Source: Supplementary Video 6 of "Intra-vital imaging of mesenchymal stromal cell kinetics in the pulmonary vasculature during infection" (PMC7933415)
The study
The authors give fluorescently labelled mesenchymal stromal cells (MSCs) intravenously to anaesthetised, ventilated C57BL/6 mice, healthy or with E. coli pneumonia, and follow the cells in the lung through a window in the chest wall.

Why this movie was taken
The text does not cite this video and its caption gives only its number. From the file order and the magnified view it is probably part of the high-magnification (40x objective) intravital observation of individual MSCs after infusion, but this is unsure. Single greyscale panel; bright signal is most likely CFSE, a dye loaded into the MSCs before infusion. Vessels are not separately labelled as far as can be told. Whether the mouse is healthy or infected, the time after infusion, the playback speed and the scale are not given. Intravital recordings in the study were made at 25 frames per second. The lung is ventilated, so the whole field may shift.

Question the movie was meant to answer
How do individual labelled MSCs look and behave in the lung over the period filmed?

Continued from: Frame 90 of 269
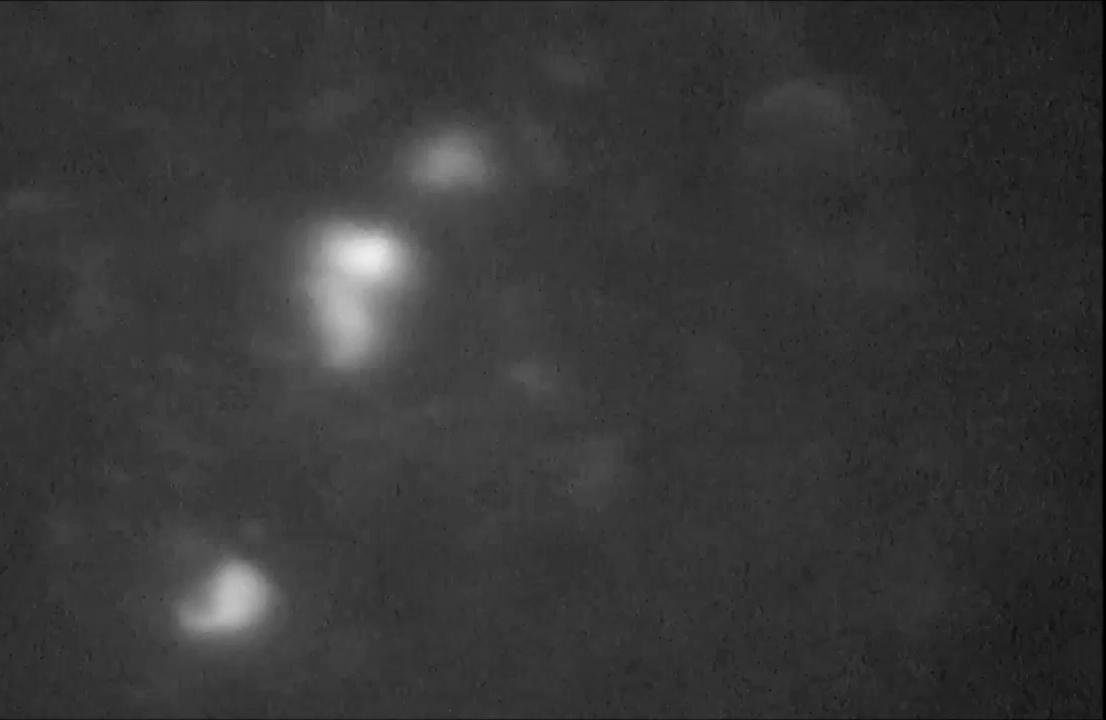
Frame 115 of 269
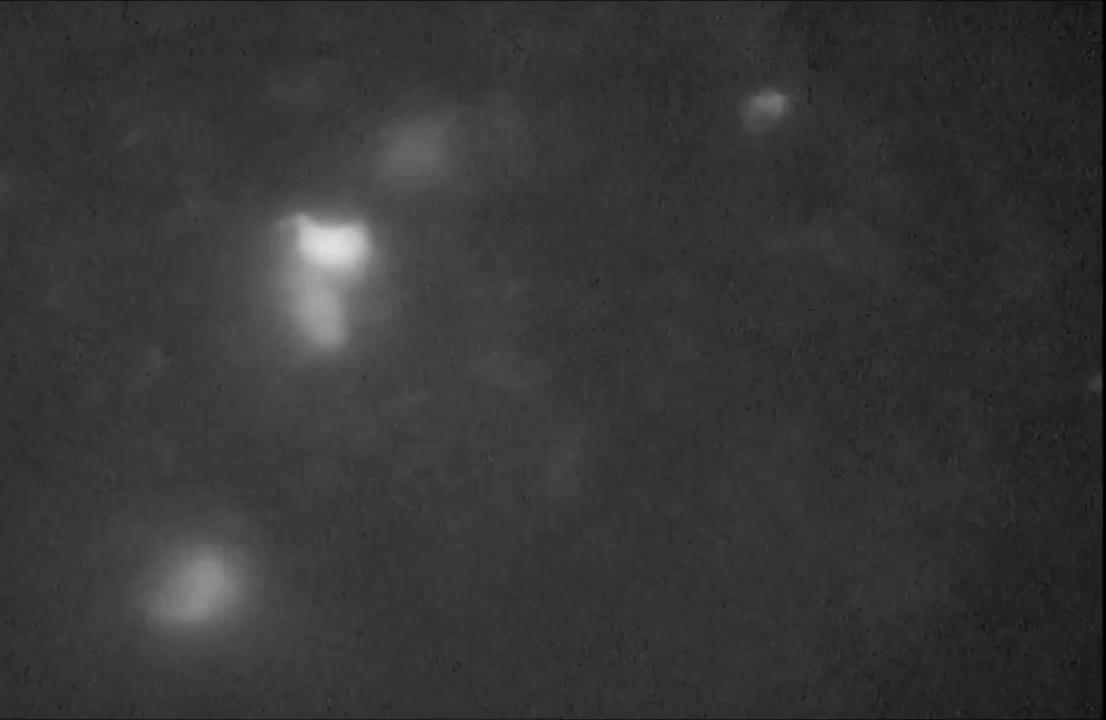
The MSCs stay lodged through recoil from one breath-like stretch and a full further ventilator cycle. By frame 95 recoil has returned all three cells together. They shift again by about a third of a cell width at frame 104, when the 14-frame rhythm predicted, with the lower cell sharpening, and are back at rest by frame 108. The arrangement at matching phases, frames 98 and 111, is almost identical, so the cells show no measurable slippage along their vessels. The blocky MSC again keeps its flat edge, corner and taper.

The second small body beside the lower cell keeps the same side and spacing from frame 90 to 94, fades, and returns at frames 104 and 105, further supporting a held fragment or debris. The spot beside the taper recurs at frames 98 and 111, and the compact body beyond the fainter cell repeats its sharpening, so both are apparently held. By frame 115 the lower cell sharpens slightly, probably as another inflation approaches. No MSC visibly crawls, detaches or sheds a fragment.

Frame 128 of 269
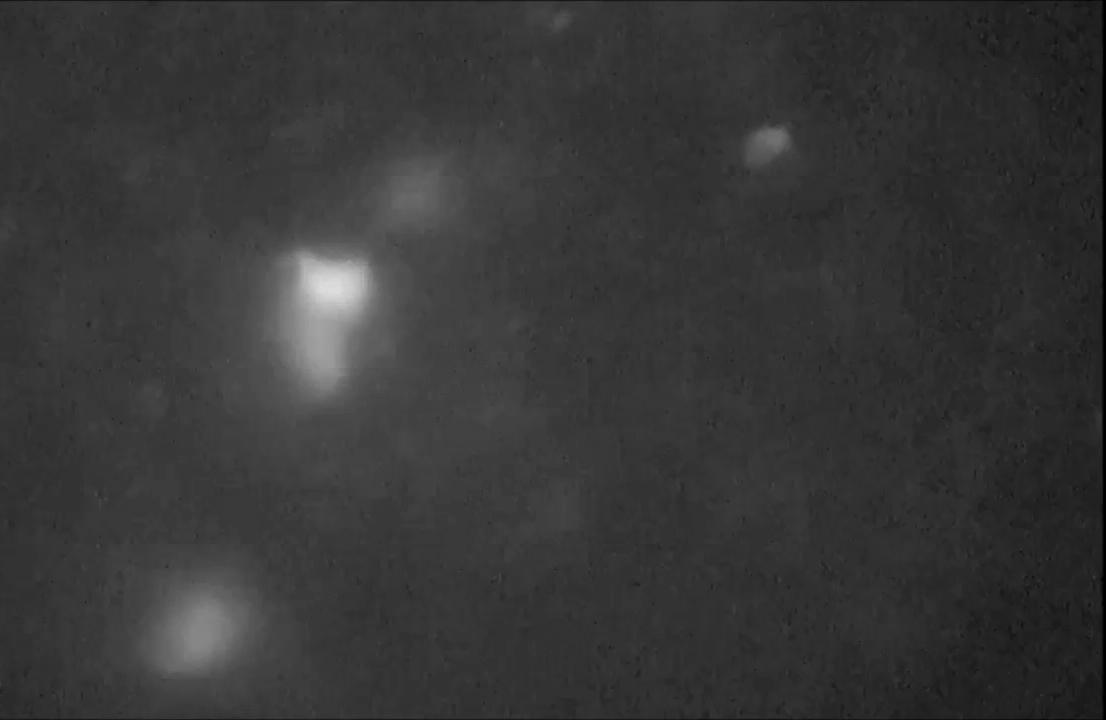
The lodged MSCs ride through another breath-like stretch, and then the lung tissue carrying them shifts in a new way. At frame 116 the cells move together by nearly half a cell width and the lower cell sharpens, 12 frames after the last excursion and so slightly earlier than the 14-frame rhythm predicted; by frame 121 they have nearly returned. The second small body beside the lower cell is clear at frame 117 and then fades. At frame 116 a fainter spot also stands where the first small body did, which supports two held bodies.

After frame 121 all three MSCs and the compact body move together roughly across the breathing direction. They stay displaced at frame 126 and have gone further by frame 128, about half a cell width in total. Their spacing is almost unchanged, so tissue settling or a stage adjustment is more likely than crawling. A small body entering at the margin after this shift moves with the tissue, so it was probably already held there.

The blocky MSC keeps its flat edge and corner. Its taper looks smoother and more continuous by frame 128, probably from focus or motion blur, which does not settle whether it is one cell or two.

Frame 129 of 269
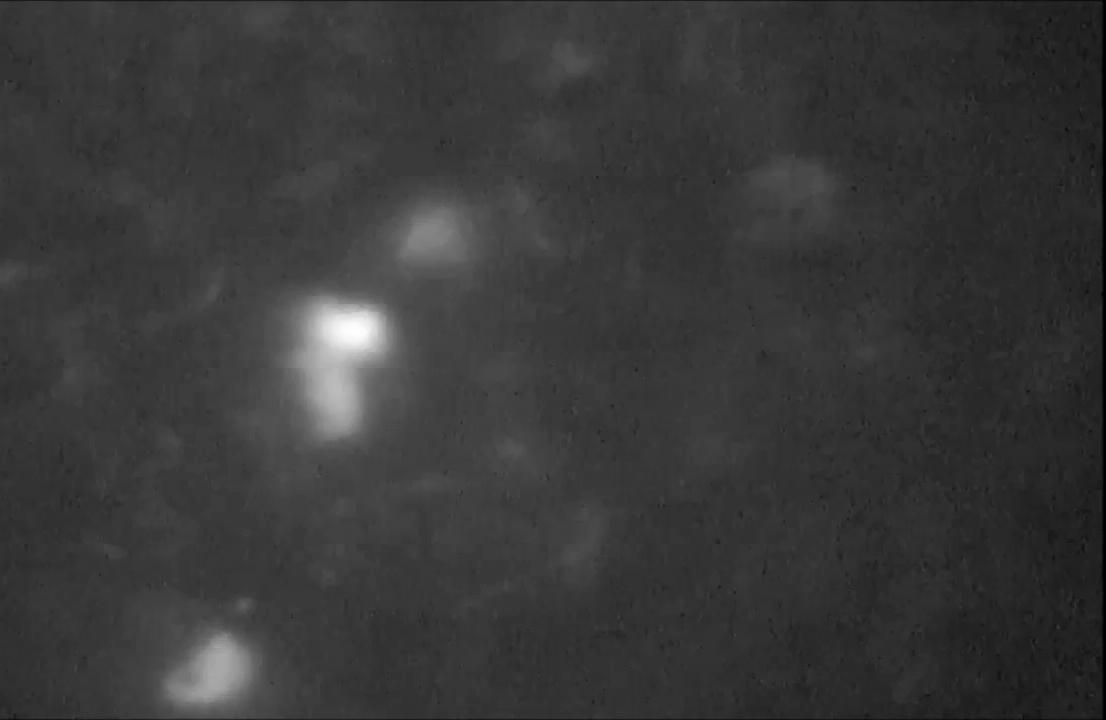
The lung tissue moves sharply again, and its lodged MSCs ride along. In one frame all three shift the same way by about two-thirds of a cell width with nearly constant spacing. The depth change matches earlier breaths: the lower cell resolves into its curved shape, the fainter cell sharpens into its wedge, and the compact body spreads into a faint disc. It comes 13 frames after the last excursion, so with the previous 12-frame interval the rhythm now runs slightly faster than before, unless some images were skipped. Much of this shift continues the recent sideways tissue movement, with a breath added to it.

The compact body moves slightly more along the breathing direction than the MSCs, which hints at stretch, though blur limits this. The second small body beside the lower cell returns to its usual side, further favouring a held fragment or debris. The blocky MSC again shows two lobes, so its smoother taper at frame 128 was probably focus rather than remodelling.

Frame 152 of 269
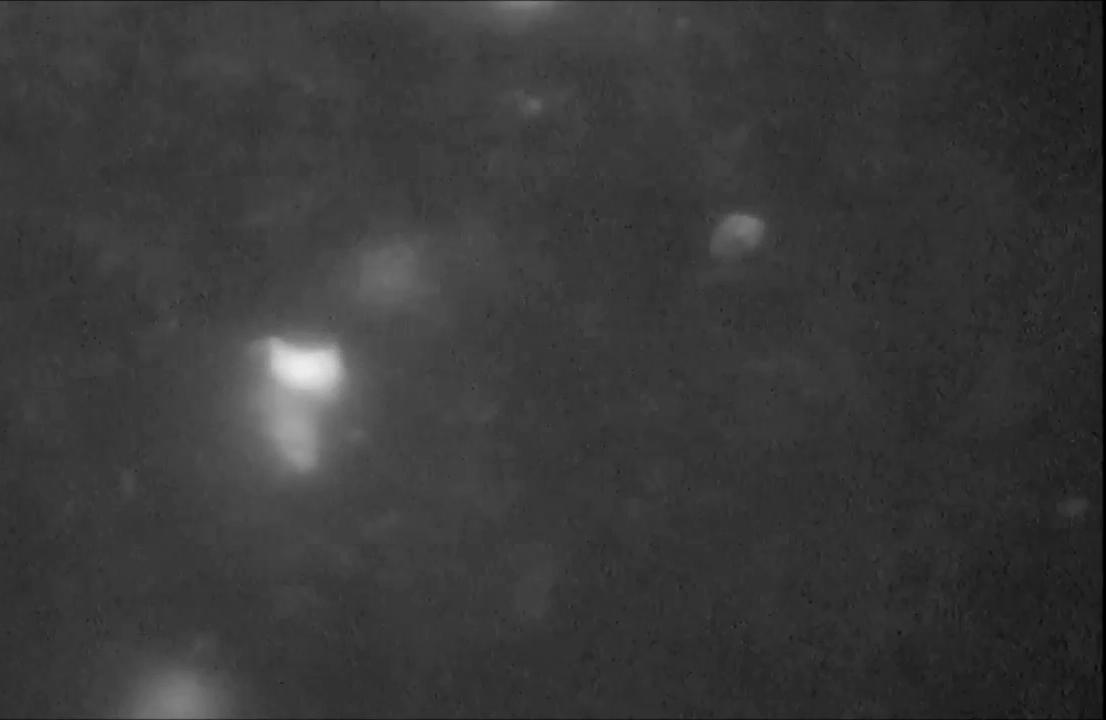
The MSCs remain lodged while the tissue completes another breath-like stretch and settles in a new position. All three cells recoil together by frame 133, shift again by frame 141, then mostly return by frame 144. That excursion follows the last by 12 frames, or 10 distinct images, about 0.40 s if 25 were recorded each second, against 0.48 s early on. Faster ventilation or skipped images could explain the change.

At rest, the cells end about a third of a cell width from their frame-137 positions, with spacing essentially unchanged, so tissue settling or stage drift fits better than crawling. The same drift brings a bright body in at the field edge by frame 141, probably another MSC already lodged outside the view rather than one newly arriving by flow.

The blocky MSC regains its corner and taper, its upper edge now looking slightly concave, perhaps through sharper focus. The compact body spreads into a ring-like disc and recondenses at its usual spacing, further supporting a held body.

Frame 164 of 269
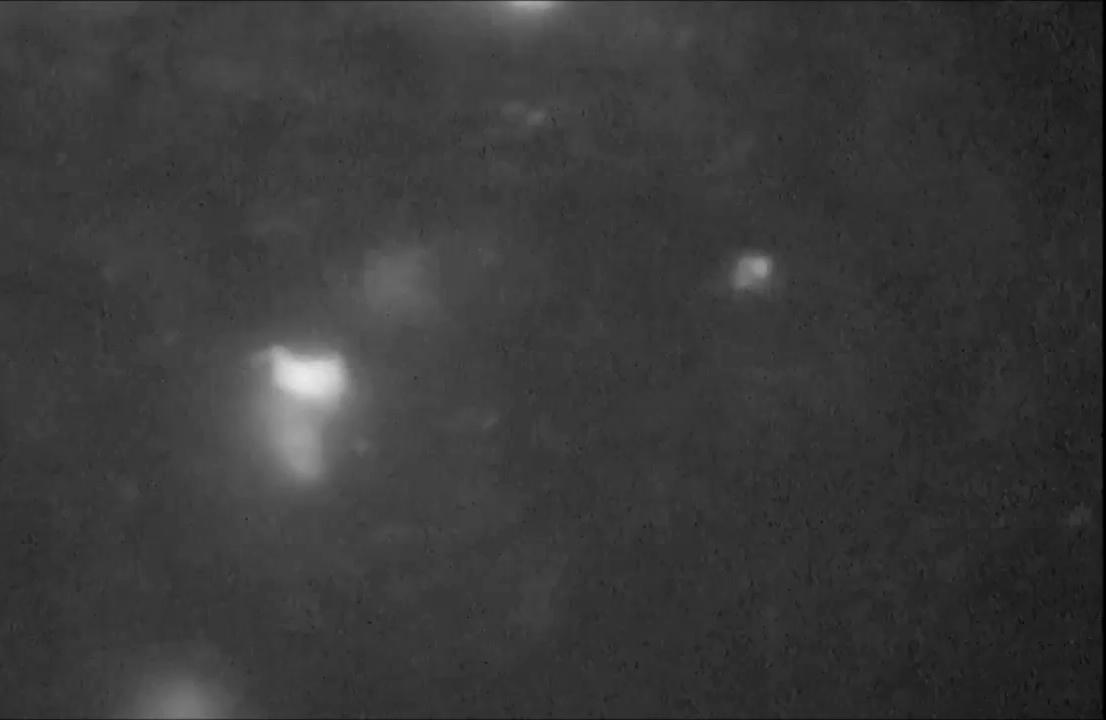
The compact body beyond the fainter cell slips while the three MSCs remain lodged. All three MSCs moved together in a breath-like stretch at frame 153, recoiled mostly by frame 156, then rested. The stretch came 12 frames after the one at frame 141, so the faster rhythm holds.

The compact body keeps its old place relative to the blocky MSC through that breath. Then, between frames 161 and 163, it condenses from a disc into a small, two-part body and moves by about 0.4 of an MSC width, roughly across the line joining it to the blocky MSC. The MSCs and the small spots stay nearly still and in unchanged focus, so local tissue strain or a general focus shift explains this poorly. Slippage or rocking in flow is more likely, and because it begins at rest, a stretch is not needed to start it. The blocky MSC's slightly concave edge and taper persist, and the spot beside the taper recurs in place.

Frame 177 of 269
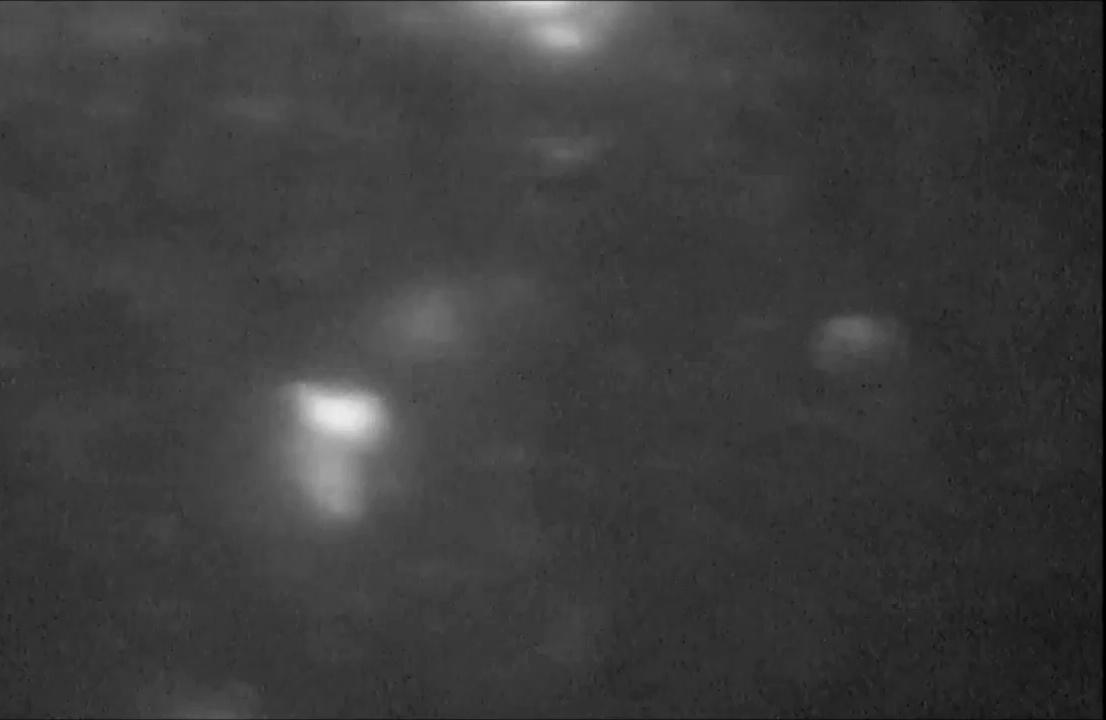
The three MSCs stay lodged, but the compact body beyond the fainter cell now travels clearly apart from them. At the breath-like excursion of frame 165 it is a faint patch already displaced, and by frame 166, as the tissue recoils, it has moved farther than the MSCs and turned outward, away from the blocky MSC. By frame 170 it lies about 0.85 MSC width from its frame-163 place relative to that cell, then keeps its new place through the rest to frame 175. It is best described as loosely held: flow or inflation-driven narrowing may have pushed it along a vessel until it caught again. Because it was already moving before this stretch, the breath may have helped the slip but did not start it.

The tissue itself rests about a third to half an MSC width from its earlier position and brings the bright body at the field edge further in. The blocky MSC keeps its concave edge, with a thin spur at its corner that softens with each excursion, so focus explains that change better than active protrusion. Frame 177 brings another excursion, 12 frames after the last.

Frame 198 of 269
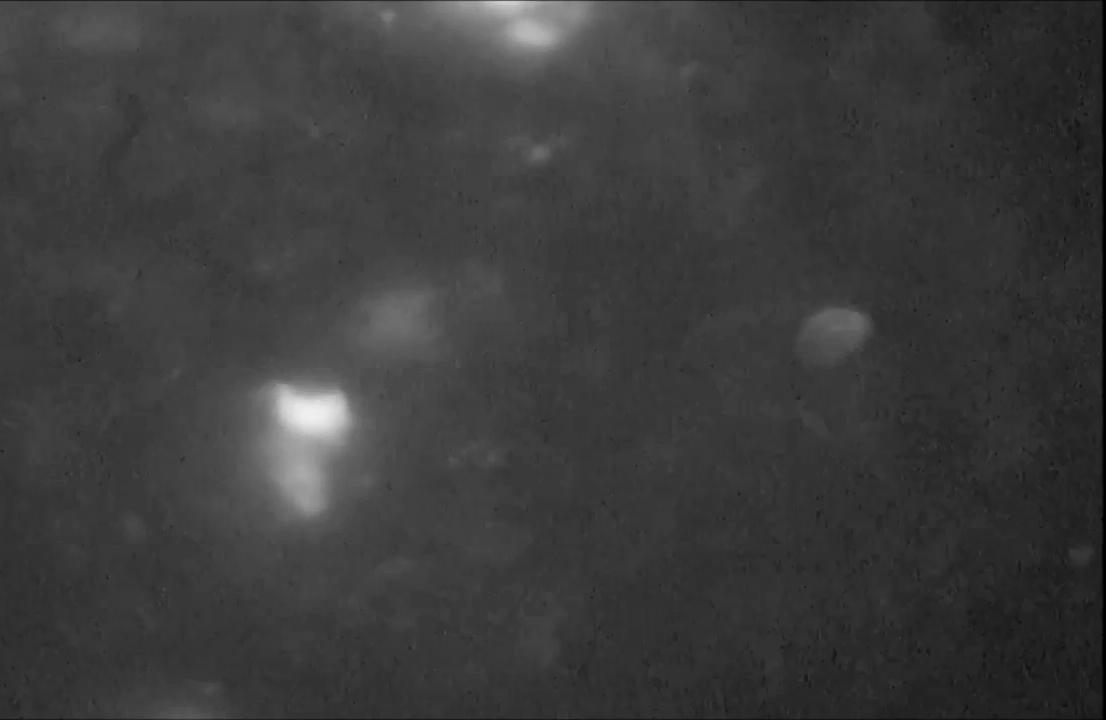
The MSCs stay lodged, and the compact body that slipped earlier is held again, then begins a small further slip. After recoil from the excursion at frame 177, and through another at frame 188, it keeps nearly the same place relative to the blocky MSC to frame 195. Between frames 195 and 198, while the tissue rests, it moves outward by about a fifth of an MSC width. This fits a loosely held body that catches and creeps along a vessel, although its blur at this stage makes the small step less certain than the earlier one.

The tissue ends displaced by about a third of an MSC width, carrying the blocky MSC, its fainter neighbour and the bright body at the edge together, so settling or stage drift is more likely than crawling. A small body entering at the margin moves with them.

From the frame-188 stretch the compact body broadens from two parts into a disc, and it is still a broad oval at frame 198, while the blocky MSC's spur weakens and its taper sharpens. The tissue has probably stayed deeper or shallower than before; true spreading or spur retraction is less likely. No MSC visibly sheds a fragment.

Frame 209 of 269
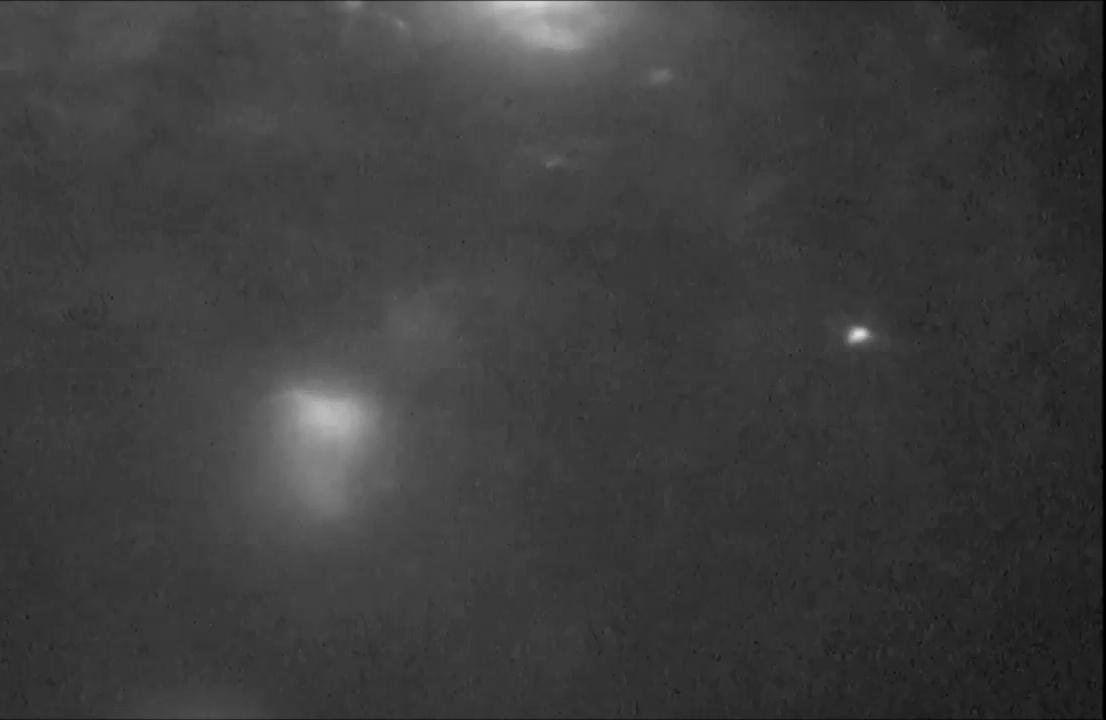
The MSCs remain lodged as the lung makes one more small excursion near frame 199 and then rests for about nine frames, with a slow drift in depth. The tissue shifts about a quarter of an MSC width by frame 200, carrying the blocky MSC, the compact body and the edge body together.

The compact body shrinks from a disc to a sharp point as the blocky MSC dims into a halo and its fainter neighbour fades. Opposite changes at different depths fit focus moving toward the compact body's layer, rather than dye leakage or bleaching. Another spot sharpens gradually near the edge body, so it is probably held in that layer too, not newly arrived.

At its sharpest, the compact body is only about a fifth of the blocky MSC's width, which favours a fragment, debris or very small cell over an intact MSC. It condenses with almost no change in spacing from frame 198. It is therefore held again, and the displacement it gained just before was not only a focus effect.

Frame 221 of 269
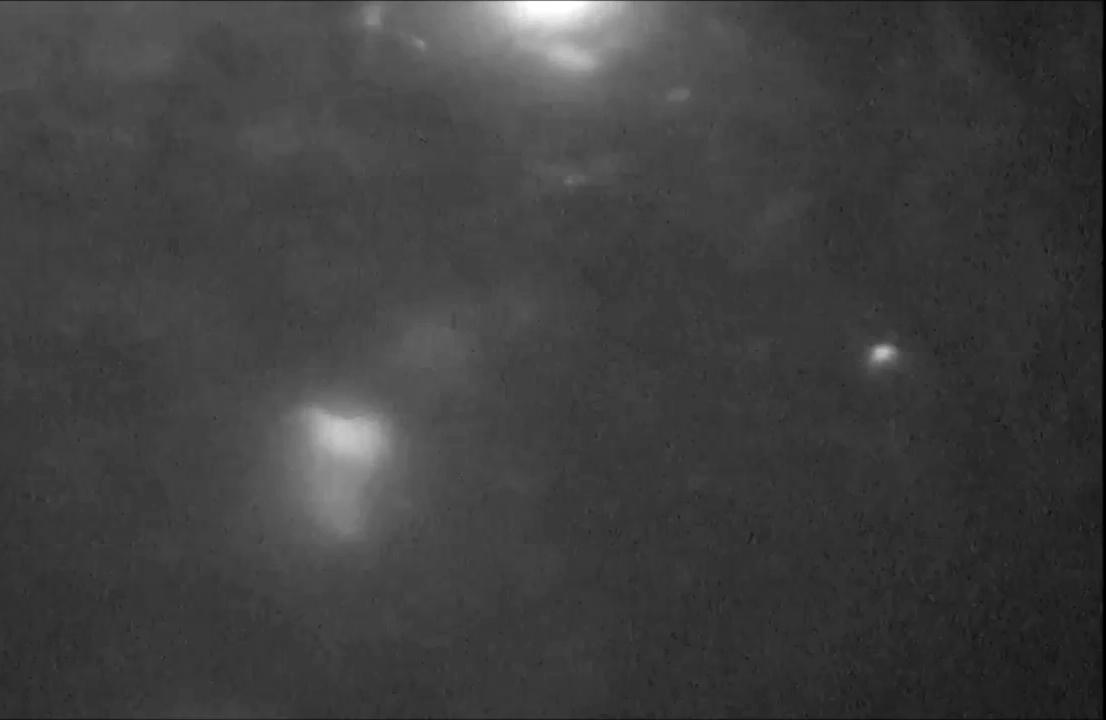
The MSCs stay lodged through one more breath-like stretch and into the next, and the small compact body keeps its place with them. The tissue shifts by frame 210, rests from about frame 213 to 219, then shifts again at frames 220 to 221, about a fifth of an MSC width from its rest position. The blocky MSC, compact body and edge body move together, with spacing between the first two almost unchanged from frame 209. The roughly 10-frame interval, 9 distinct images against 12 early on, is shorter, so either the breathing is faster or images were skipped.

The blocky MSC, haloed at rest, now brightens with each stretch. At the peak of frame 220 it is soft and two-lobed while its fainter neighbour sharpens, and on recoil at frame 221 it regains its concave edge and corner spur. Focus therefore sweeps through the cell and past it, which suggests that slow drift has left the resting focus shallower and each inflation lifts deeper tissue into it. The MSC's halo and weakened spur were therefore defocus, not spreading or retraction. The lower cell's probable glow has left view, so its hold can no longer be tested.

